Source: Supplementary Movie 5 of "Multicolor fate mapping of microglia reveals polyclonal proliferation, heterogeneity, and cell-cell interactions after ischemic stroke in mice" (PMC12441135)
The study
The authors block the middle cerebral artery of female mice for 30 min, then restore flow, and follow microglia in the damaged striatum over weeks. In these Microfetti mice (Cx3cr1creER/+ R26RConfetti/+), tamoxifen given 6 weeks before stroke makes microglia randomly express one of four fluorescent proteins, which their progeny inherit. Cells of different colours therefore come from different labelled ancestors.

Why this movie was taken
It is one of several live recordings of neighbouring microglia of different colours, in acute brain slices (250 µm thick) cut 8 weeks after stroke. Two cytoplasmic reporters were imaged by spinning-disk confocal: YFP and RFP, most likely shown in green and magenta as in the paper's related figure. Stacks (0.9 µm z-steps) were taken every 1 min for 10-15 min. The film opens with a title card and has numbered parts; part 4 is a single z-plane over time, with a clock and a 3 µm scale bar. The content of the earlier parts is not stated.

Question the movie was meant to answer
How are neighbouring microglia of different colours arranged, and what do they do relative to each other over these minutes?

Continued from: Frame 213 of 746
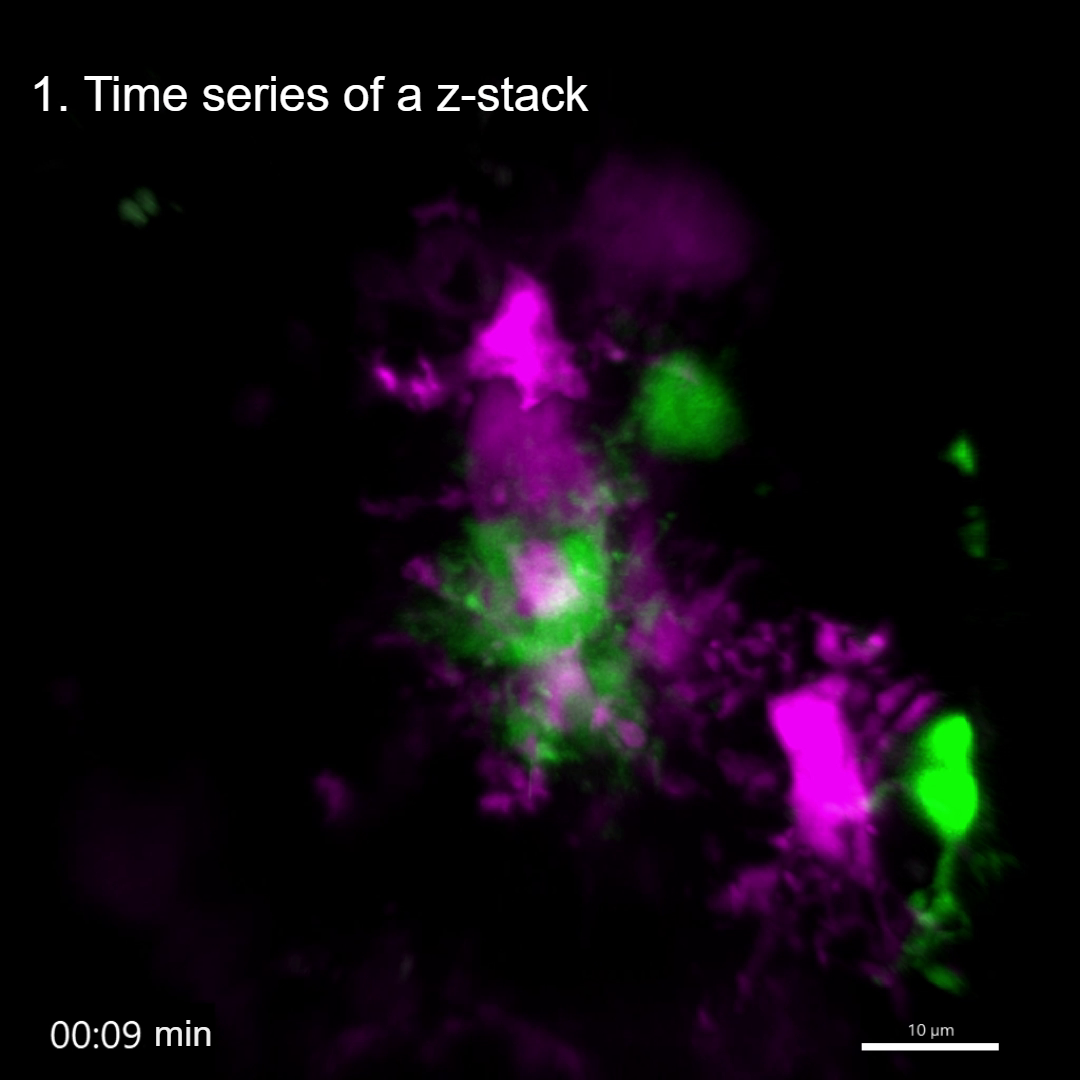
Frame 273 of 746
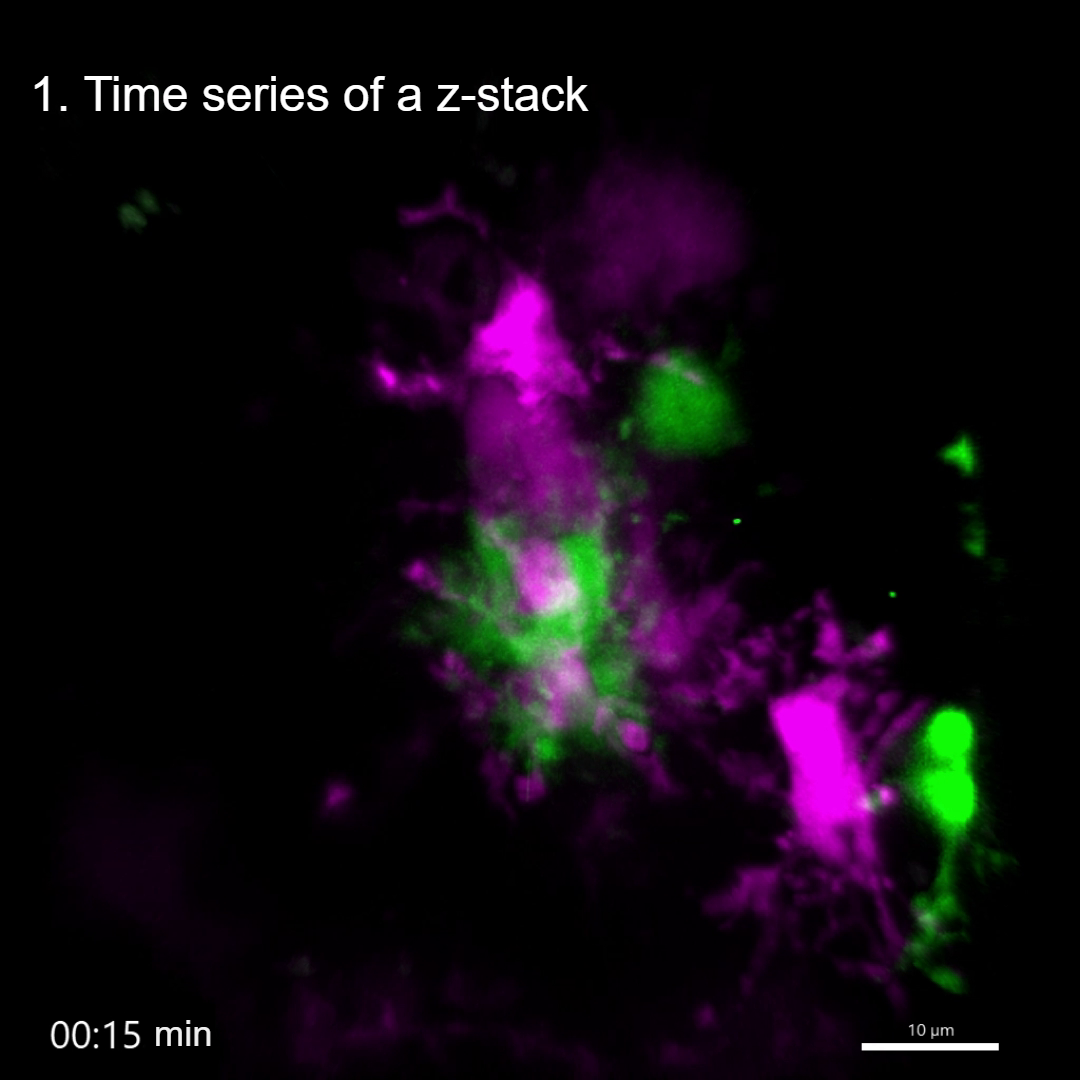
The central YFP microglia keeps its hold on the RFP-positive body to the end of the 15 minutes, and the body neither shrinks nor breaks up. The contact therefore outlasts the remodelling around it, although a projected overlap still cannot be excluded. The column from the second RFP body stays withdrawn at first, but thin RFP strands return to the gap from about 12 min and the first body's shoulder process lengthens at 14-15 min. Contact between the two RFP bodies thus seems to come and go.

Other activity is also in fine processes, probably through local actin assembly and disassembly. The brightest RFP soma has blunted the point it had pushed over its dim neighbour, so that extension was transient. Beyond this soma, an RFP process becomes a sharper, branched arm over the last few minutes, by growing or by moving into the imaged depth; slightly crisper images late in the series may contribute.

Beside the elongated RFP cell, the YFP process keeps its tip against the RFP soma. The RFP arm opposite is less steady: it strengthens at 12-13 min, fades, and at 15 min gives way to a small RFP bead beside the YFP tip. A similar bright fold flickered there at 7 min, so this is probably a curling or retracting process rather than transfer. The YFP soma keeps its two-lobed outline, which alone does not indicate division.

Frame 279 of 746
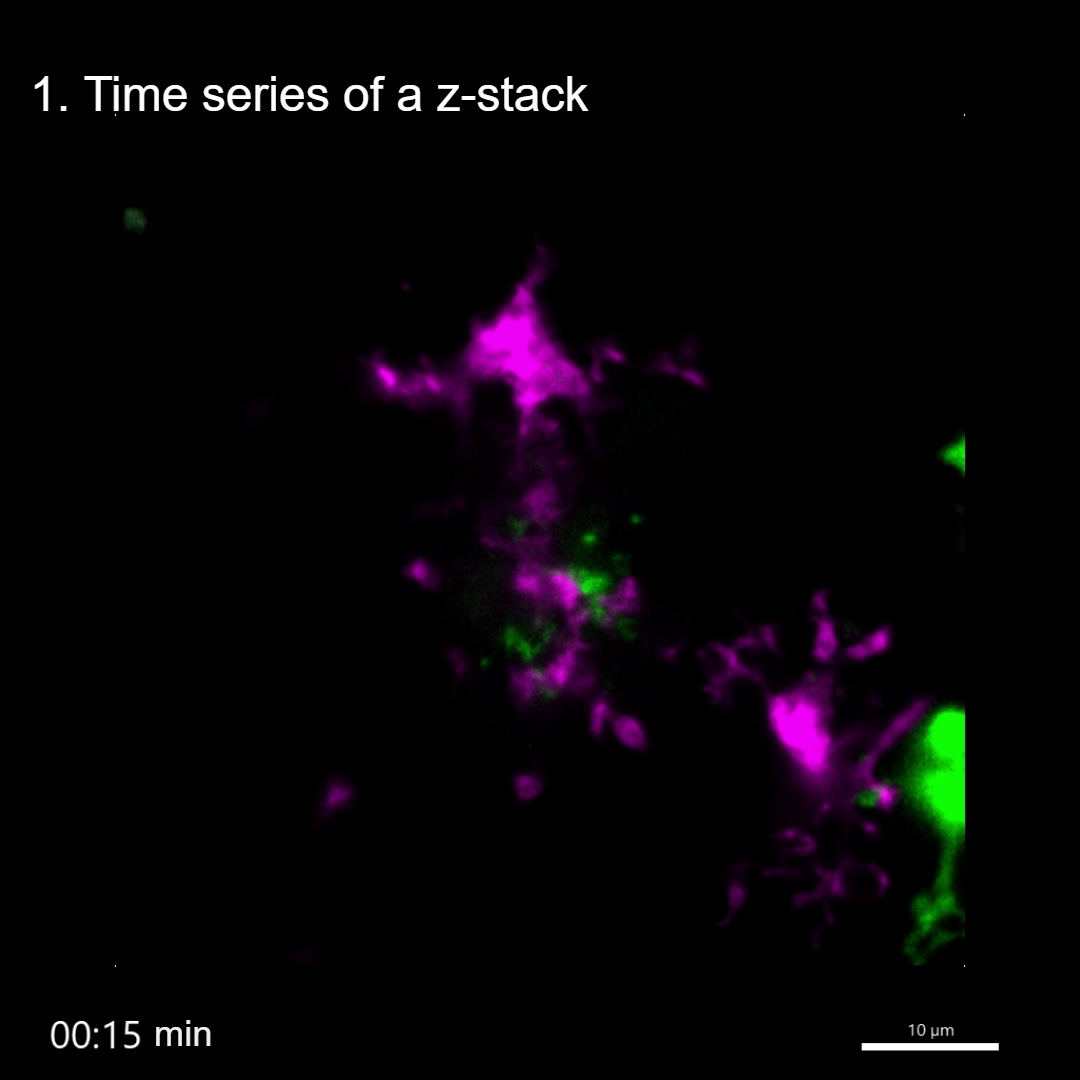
The clock still reads 15 minutes, so the microglia have not suddenly lost cytoplasm or retracted. The film now probably shows a thinner optical section, or one face of the stack, which reveals how the cells are layered.

The round YFP cell and the dim RFP body below the brightest RFP soma drop out, so they probably lie at another depth. That soma overlies its dim neighbour rather than necessarily pressing into it, and the point I described continues as a faint, irregular RFP process running toward the central cluster. Some RFP material there may therefore belong to this cell's arbor.

In the cluster, RFP and YFP patches sit side by side and interdigitate with little mixing, which favours interlocked surfaces over fusion. Only scattered pieces of YFP cytoplasm lie at this level, so this is probably the edge of the YFP cell's embrace, and a thin RFP strand joins the two main RFP patches. Beside the elongated RFP cell, the RFP bead and the tip of the YFP process separate into abutting pieces, supporting process contact rather than shared cytoplasm.

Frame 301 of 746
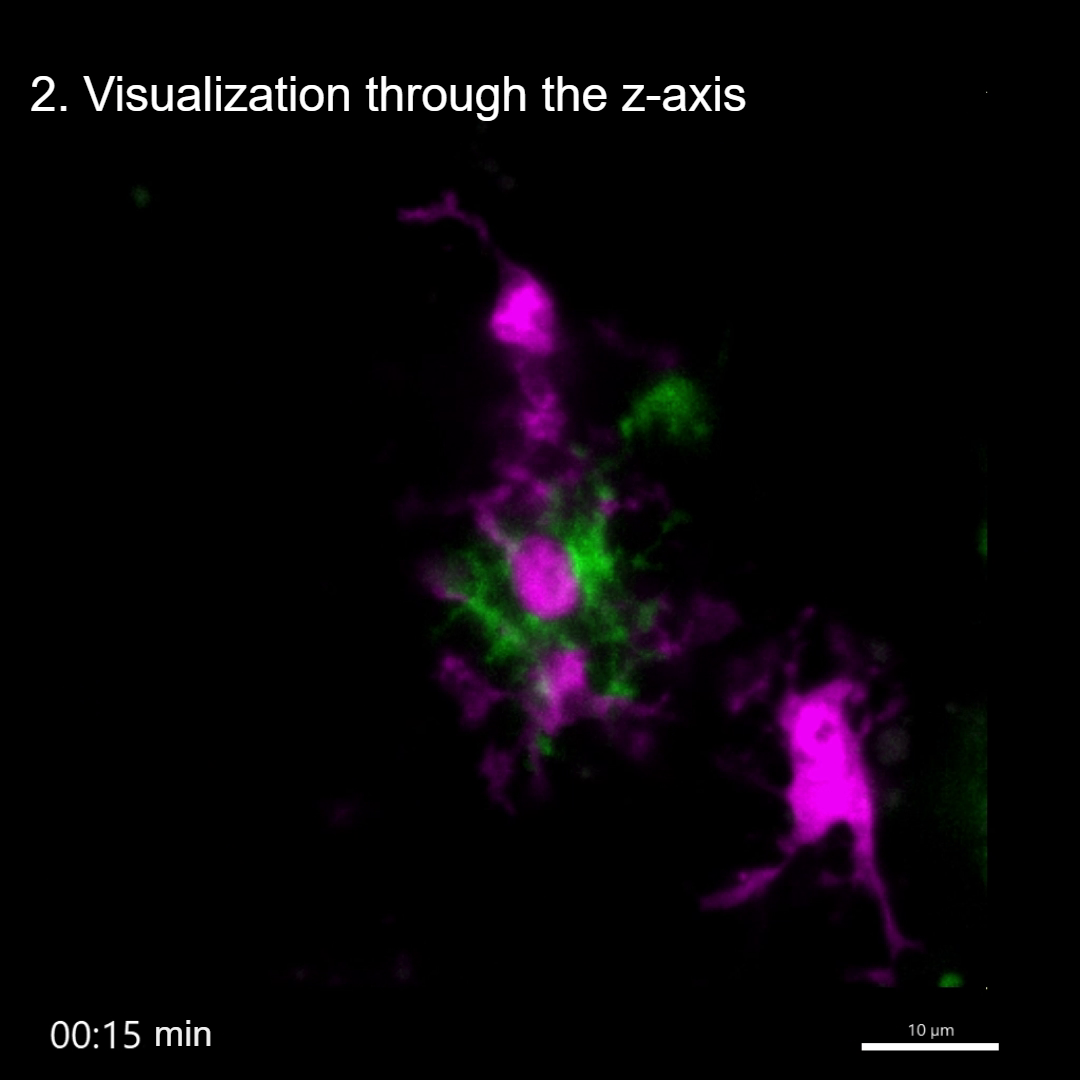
The clock stays at 15 minutes while the view steps through depth, so these changes show how the microglia are layered, not movement. Deeper in the cluster, the RFP patches merge into a smooth oval body, about 5 by 6 µm, with lacy YFP cytoplasm along both sides and below. This weakens simple overlap in depth and favours true nesting. The YFP border is incomplete, with its widest opening toward the brightest RFP soma.

An RFP process leaves the oval's shoulder through that opening. In the planes just passed it is thick and continuous with the oval on one side and with RFP branches on the other, and a thinner RFP strand ran from the oval to the second RFP body. The oval is therefore probably the soma of an RFP microglia held within a YFP neighbour rather than an engulfed fragment, although some processes may belong to other cells.

The rounded YFP cell reappears here, confirming that it lies deeper. The elongated RFP soma contains a small dark hole, possibly a vacuole or phagosome.

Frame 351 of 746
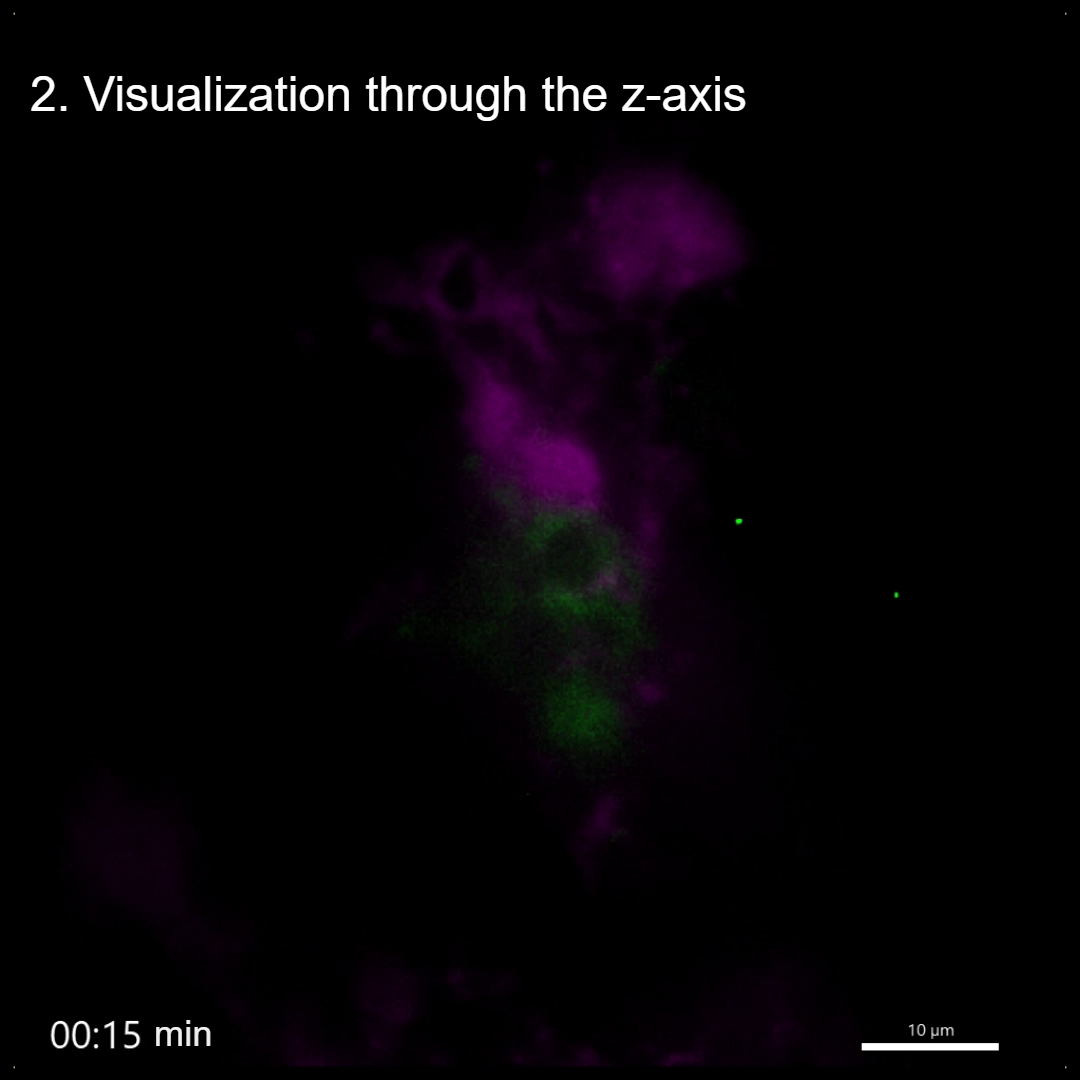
The microglia in the cluster turn out to be fitted together in depth, with the clock still at 15 minutes. As the oval RFP body passes out of focus, a smooth, bright YFP mass, probably that cell's own soma, appears beside and beyond it. Its curved profile and the RFP lingering along its flank suggest the YFP soma cups its neighbour, strengthening true nesting over chance overlap.

Farther through the stack, the dim RFP cell resolves into a long soma whose end abuts the YFP cell, adding a second soma-soma contact. The nested RFP body could be a lobe of this cell, so my identification of a separate soma is less secure.

The deepest YFP ring surrounds a mostly dark space about 3 µm wide, perhaps a large vacuole or part of an unlabelled cell; the projected horseshoe may therefore have combined structures at different depths. The overall dimming probably reflects light loss in deep tissue.

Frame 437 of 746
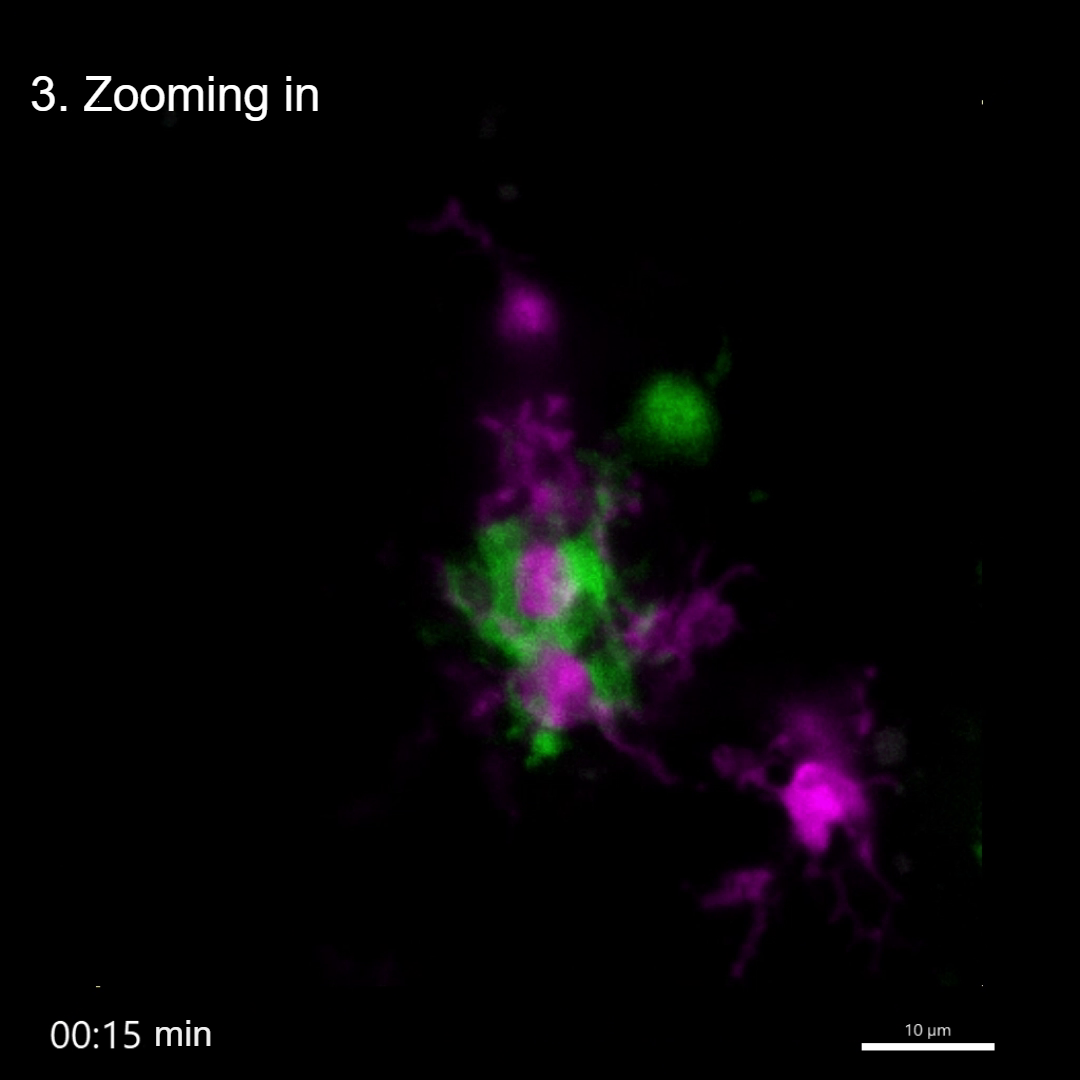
The microglia keep the same nested arrangement as the view returns through the stack; the clock still reads 15 minutes, so the shape changes are depth, not movement. The deepest YFP ring and its dark space reappear because the same planes are replayed, so this adds no independent support for what they are. Above them, the YFP soma is a smooth crescent, and the oval RFP body (about 4 by 6 µm) then emerges on its concave side. This supports cupping of one cell by another. Mixed signal lies mainly along their borders, as expected for closely apposed membranes rather than fusion.

The long RFP soma narrows toward the YFP cell and gives way to branched RFP processes near the oval body. The two may be continuous, so the oval could still be a lobe of that cell. The second RFP body, also framed by YFP, appears to send out a thin process of about 8 µm. It is thus probably part of an intact microglia rather than engulfed debris, unless that process belongs to a neighbour.

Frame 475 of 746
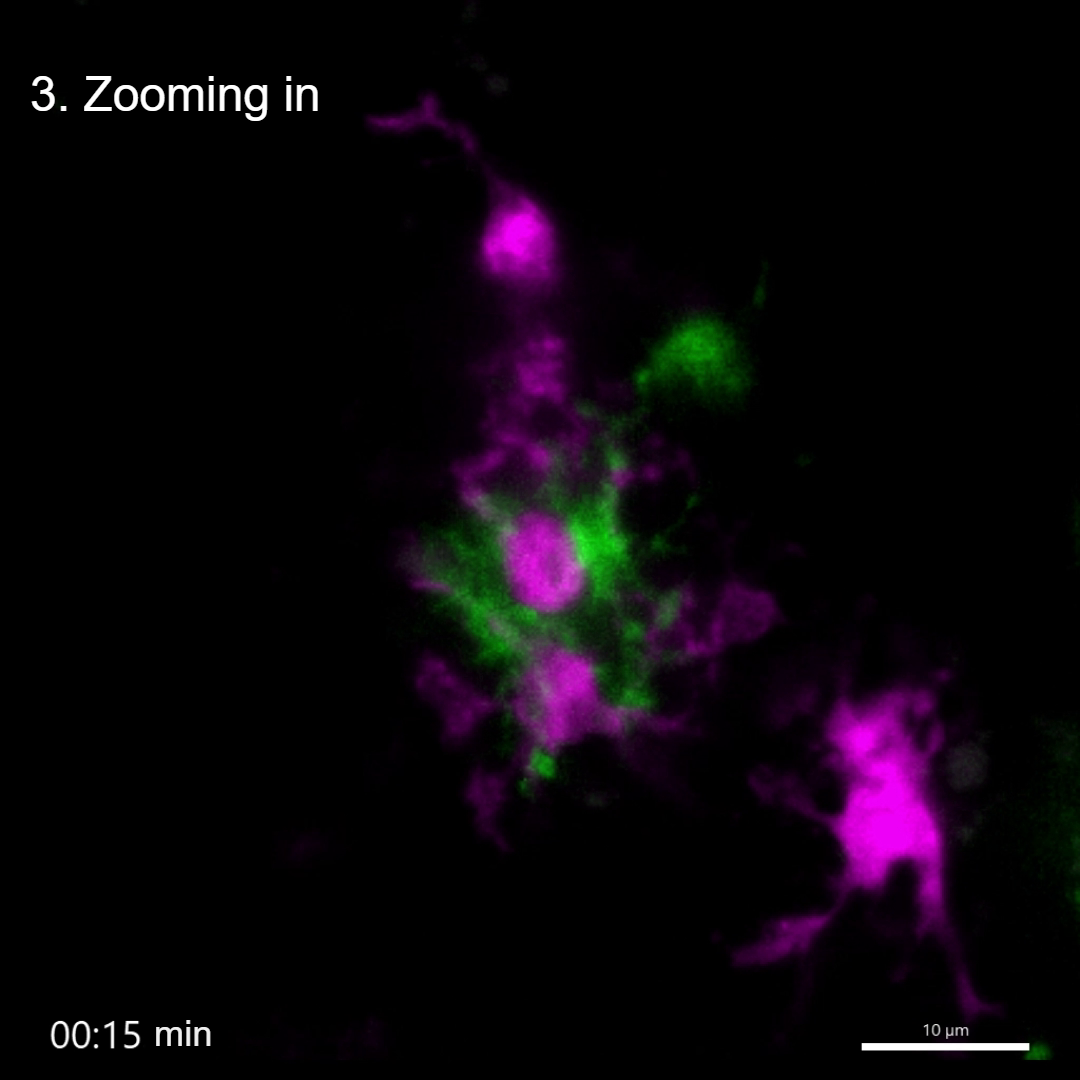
At 15 minutes of biological time, the YFP microglia still holds its RFP neighbour. The brief shift through depth early in this interval, followed by magnification, shows more of how they fit together. The RFP oval, about 4.5 by 6 µm, now has a smooth, complete outline. A slightly dimmer patch inside it is only about 1 by 2 µm, small for a microglial nucleus; it could be a vacuole, uneven cytoplasm or the edge of a nucleus. Unfused fluorescent proteins of this size can often enter nuclei, so the lack of a large dark nucleus does not argue against a soma, and a neck to the long RFP cell at another depth is not excluded.

The YFP cell changes from broad cytoplasm to lacy sheets and strands, with its densest part pressed along one flank of the oval. It therefore seems to embrace the RFP soma with a folded, incomplete surface, not a closed capsule expected of a sealed phagosome. The second RFP body stays framed by YFP, and its long process leaves the plane.

Outside the cluster, the elongated RFP cell shows its full soma and thick arms, so close proximity does not mean that every neighbour becomes nested.

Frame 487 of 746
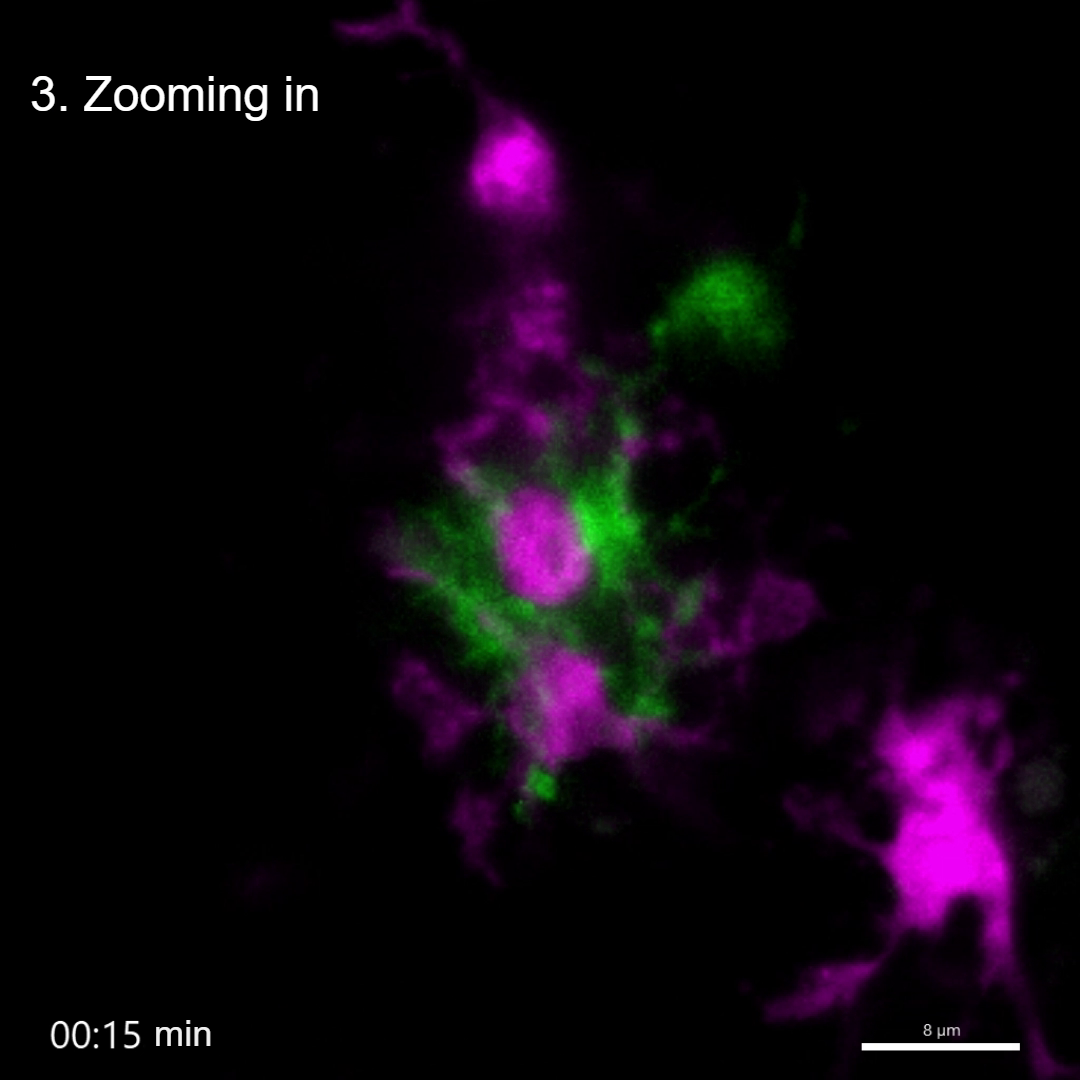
The microglia do not visibly change here: the clock stays at 15 minutes and the same optical plane is simply enlarged, so the interval adds no evidence of movement.

The larger view clarifies how the YFP cell sits between its neighbours. The second RFP body is nearly as large as the oval, and about 2-3 µm of YFP-containing territory separates them at this level. The YFP cell thus seems to send cytoplasm between two RFP partners, or between two lobes of one RFP cell joined at another depth. Colour cannot distinguish these, because both bodies carry the same reporter. Two earlier views favour partners that touch through processes: the link seen in shallower planes is a thin strand rather than a broad neck, and in the projected series the column between them thickened and thinned within minutes.

